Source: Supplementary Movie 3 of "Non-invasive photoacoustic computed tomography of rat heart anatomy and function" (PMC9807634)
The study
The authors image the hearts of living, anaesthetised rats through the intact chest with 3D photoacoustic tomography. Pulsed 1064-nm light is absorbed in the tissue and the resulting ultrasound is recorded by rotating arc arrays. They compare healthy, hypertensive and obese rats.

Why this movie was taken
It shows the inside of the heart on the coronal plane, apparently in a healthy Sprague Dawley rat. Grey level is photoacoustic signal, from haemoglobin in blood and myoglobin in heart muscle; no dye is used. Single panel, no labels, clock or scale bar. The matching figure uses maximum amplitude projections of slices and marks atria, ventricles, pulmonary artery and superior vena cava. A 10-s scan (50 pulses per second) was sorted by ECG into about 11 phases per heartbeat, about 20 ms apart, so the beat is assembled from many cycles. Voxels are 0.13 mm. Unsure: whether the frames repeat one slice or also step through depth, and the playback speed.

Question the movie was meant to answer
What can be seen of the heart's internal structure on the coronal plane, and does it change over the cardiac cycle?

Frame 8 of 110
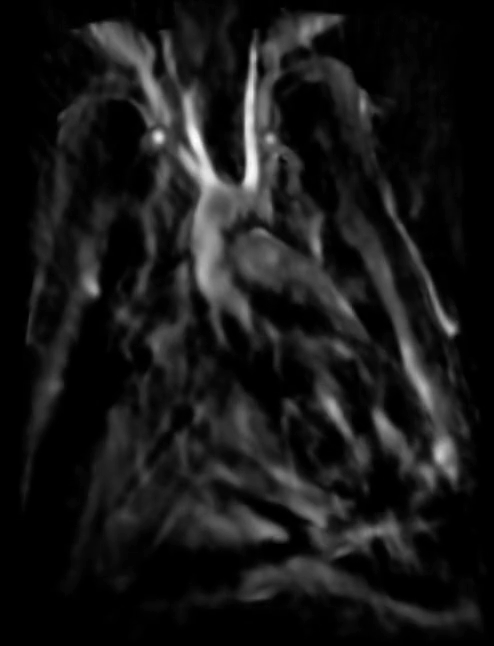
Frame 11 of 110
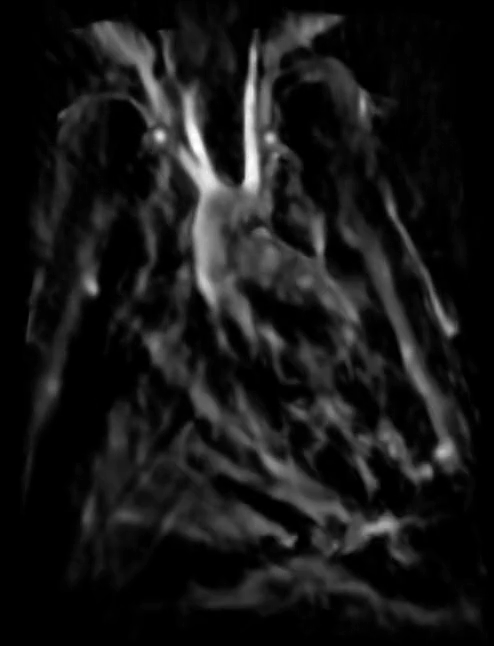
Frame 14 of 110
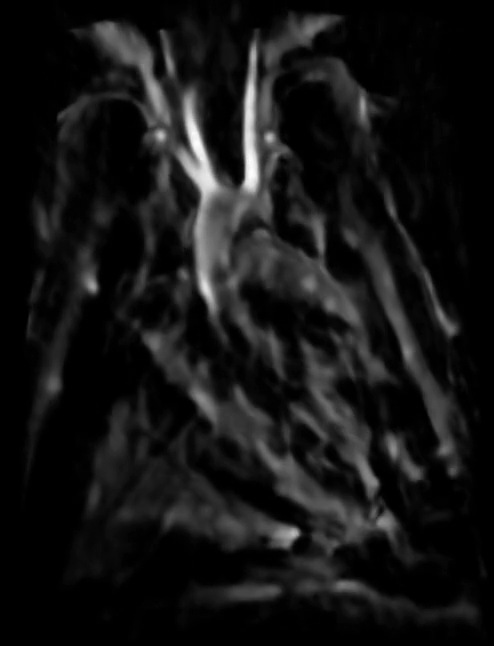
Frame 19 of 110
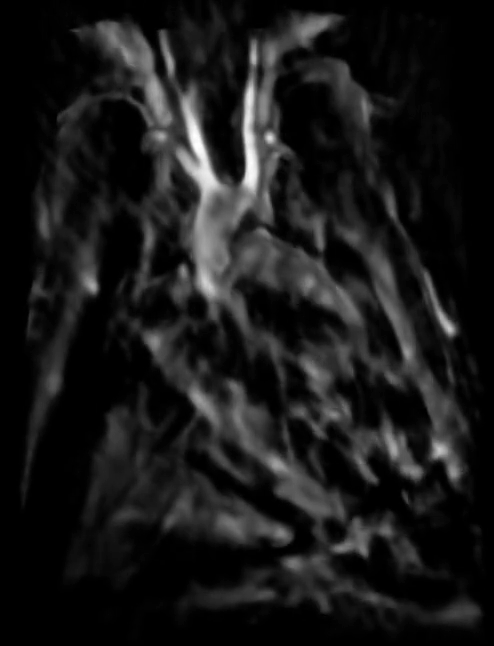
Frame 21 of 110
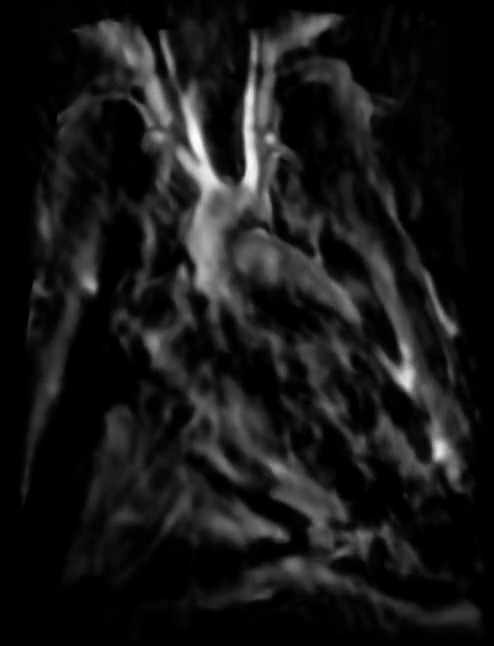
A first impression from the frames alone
The trunk is longer and more tapered at end-systole, when arterial pressure should widen it. Seen: the root reaches apexward and the lower trunk becomes a narrow, one-sided taper around frames 13-17 (again 36-39 and 58-60). It broadens again by frames 19-21 (41-43, 63-65) while the neck branches hardly move. Known: ejection pressure distends an elastic aorta, and descent of the heart's base stretches it lengthwise. Inference: lengthwise stretch may narrow the visible lower segment despite higher pressure, or the root may tilt or rotate partly out of the plane. If the trunk were a vein, narrowing could instead report drainage. The notes treat the descent, but not the conflict between narrowing and systolic pressure.

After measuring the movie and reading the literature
Rat aorta's apparent systolic narrowing is unproven
In one replayed heartbeat from one rat, the bright part of the aorta looks longer and its lower end thinner when the heart has finished squeezing, but the thinner look comes with dimming of its interior and cannot be taken as a true narrowing from this single slab.

The test that would decide this, the aorta's true cross-section in the 3D volumes, cannot be run on one filtered slab. What follows rests on one assembled beat of one rat, replayed five times, so later recurrences do not replicate it. Neither of the two other movies could test it.

The trunk is labelled 'Aorta' in the source figure, apart from the superior vena cava, and it joins the neck arteries.

Seen: between Time 0 and end-systole the bright tip moves apexward further than the arch notch does, so the bright trunk is 8-12% longer at two of four thresholds; at the two lower thresholds it is not longer. Descent of the root with systolic stretch is established. In anaesthetised mice the ascending aorta lengthens about 6% and widens in the same phase; in people the annulus descends about 12 mm.

Seen: half-maximum width falls in four of seven rows, most strongly in the lower trunk (33-34 to 14-17 pixels), stays the same in one and rises in two. The lower narrowing comes with a change of brightness pattern. The core falls from 118 to 48 grey levels, the left strip and a right rim brighten, and the right limit moves outward by 10 pixels. If that rim belongs to the aorta, the vessel has not narrowed. If it belongs to a neighbour, this argument fails.

Several measurements go against simple pressure widening: left edges move inward by 3-6 pixels, low-threshold lower area falls 7%, and the upper trunk is widest just after, not at, end-systole. The left carotid does widen in systole, at two of two rows, but by about a voxel or less.

Untested: why the core dims. The root may tilt out of the slab, or the high-pass and vesselness filtering may draw a wide vessel as bright edges (Methods). A tube simulation with guessed filter scales gives no hollowing at 0.75 mm radius, mixed results at 1.0 mm and hollowing at 1.25 mm; the trunk lies in between. Constant-volume stretch of 12% would thin a tube by only about 6%, too little for the halving (inference).

The source paper does not discuss trunk shape. Its control aortic signal peaks around 0.4-0.5 T, read by the authors mainly as blood volume and oxygenation. That leans against narrowing, although trunk brightness in this movie falls.

Conclusion: known systolic lengthening, with a taper that is more likely slice motion or display than lost calibre (about 70%). True narrowing is about 10%. The pressure conflict is not established, because filtered brightness in one slab is not calibre.

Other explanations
(1) True narrowing by lengthwise stretch, about 10%. For: bright tip lengthens 8-12% in 2 of 4 thresholds; 4 of 7 rows narrow. Against: at constant volume +12% length thins a tube by only about 6% (inference), while the bright strip halves; rows 245 and 260 do not narrow; mouse aorta widens while lengthening. Not excluded.
(2) The strip below row 265 is another structure (caval or atrial edge, coronary, outflow tract) that the trunk tip abuts, about 12%. For: a waist near row 265 and a gap at end-systole. Against: the left edge looks continuous.
(3) Gating or reconstruction error, about 6%. For: about 200 azimuthal positions per phase. Against: smooth over several phases; neck vessels steady.
(4) The trunk is a vein, about 2%. Against: Fig. 2c labels it 'Aorta' and labels the SVC separately; it joins the bright neck arteries.
The tilt (reader's own second option) and display-hollowing readings in the best explanation cannot be separated here.

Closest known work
PMC6128471 (opened passages) is the nearest: anaesthetised mice, ultrasound speckle tracking; ascending aorta 4.22 mm in diastole, 4.46 mm in systole (stretch about 1.06), with distension slightly greater than extension. Same: rodent systolic lengthening. Differs: mouse, ultrasound, diameter rises. Left as new: at most seeing it in a rat by photoacoustics; no new biology.
PMC6069890 (opened): human annulus descends 11.6 ± 2.9 mm in systole; no narrowing reported in the passages read.
PMC7892736 (opened): axial stretch of proximal aorta and its effect on distensibility estimates.
PMC11329543 (opened): human axial strain 1-14%; says axial strain decreases circumferential strain, the nearest print to the reader's idea, but as less widening.
PMC8230589 (opened): axial and circumferential strains both positive, 0.02-0.05.
PMC11200724 (opened): root displaced to apex, aorta stretched.
PMC9424748 (opened): limited bandwidth distorts photoacoustic intensities.
PMC3559866 (search opening only): aortic diameter measures are sensitive to through-plane motion.

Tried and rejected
Steepest-gradient edges jumped to neighbours (ranges 18-37 px at rows 205, 225, 262, 294), so half-maximum and fixed-level widths were used. The first width pass was clipped at x = 234 and redone. Grey-40 left limit failed in 7 of 11 phases and is reported as such. Thresholds 60 and 80 gave no lengthening and are reported. Movie 2's bright spot changes but could not be identified as aorta and was not used. Treating the five replays as replicates was rejected. An earlier draft called the interpretation 'not supported' with 85% confidence; after recounting the rows that narrow I lowered it to 'cannot tell' and about 70%.

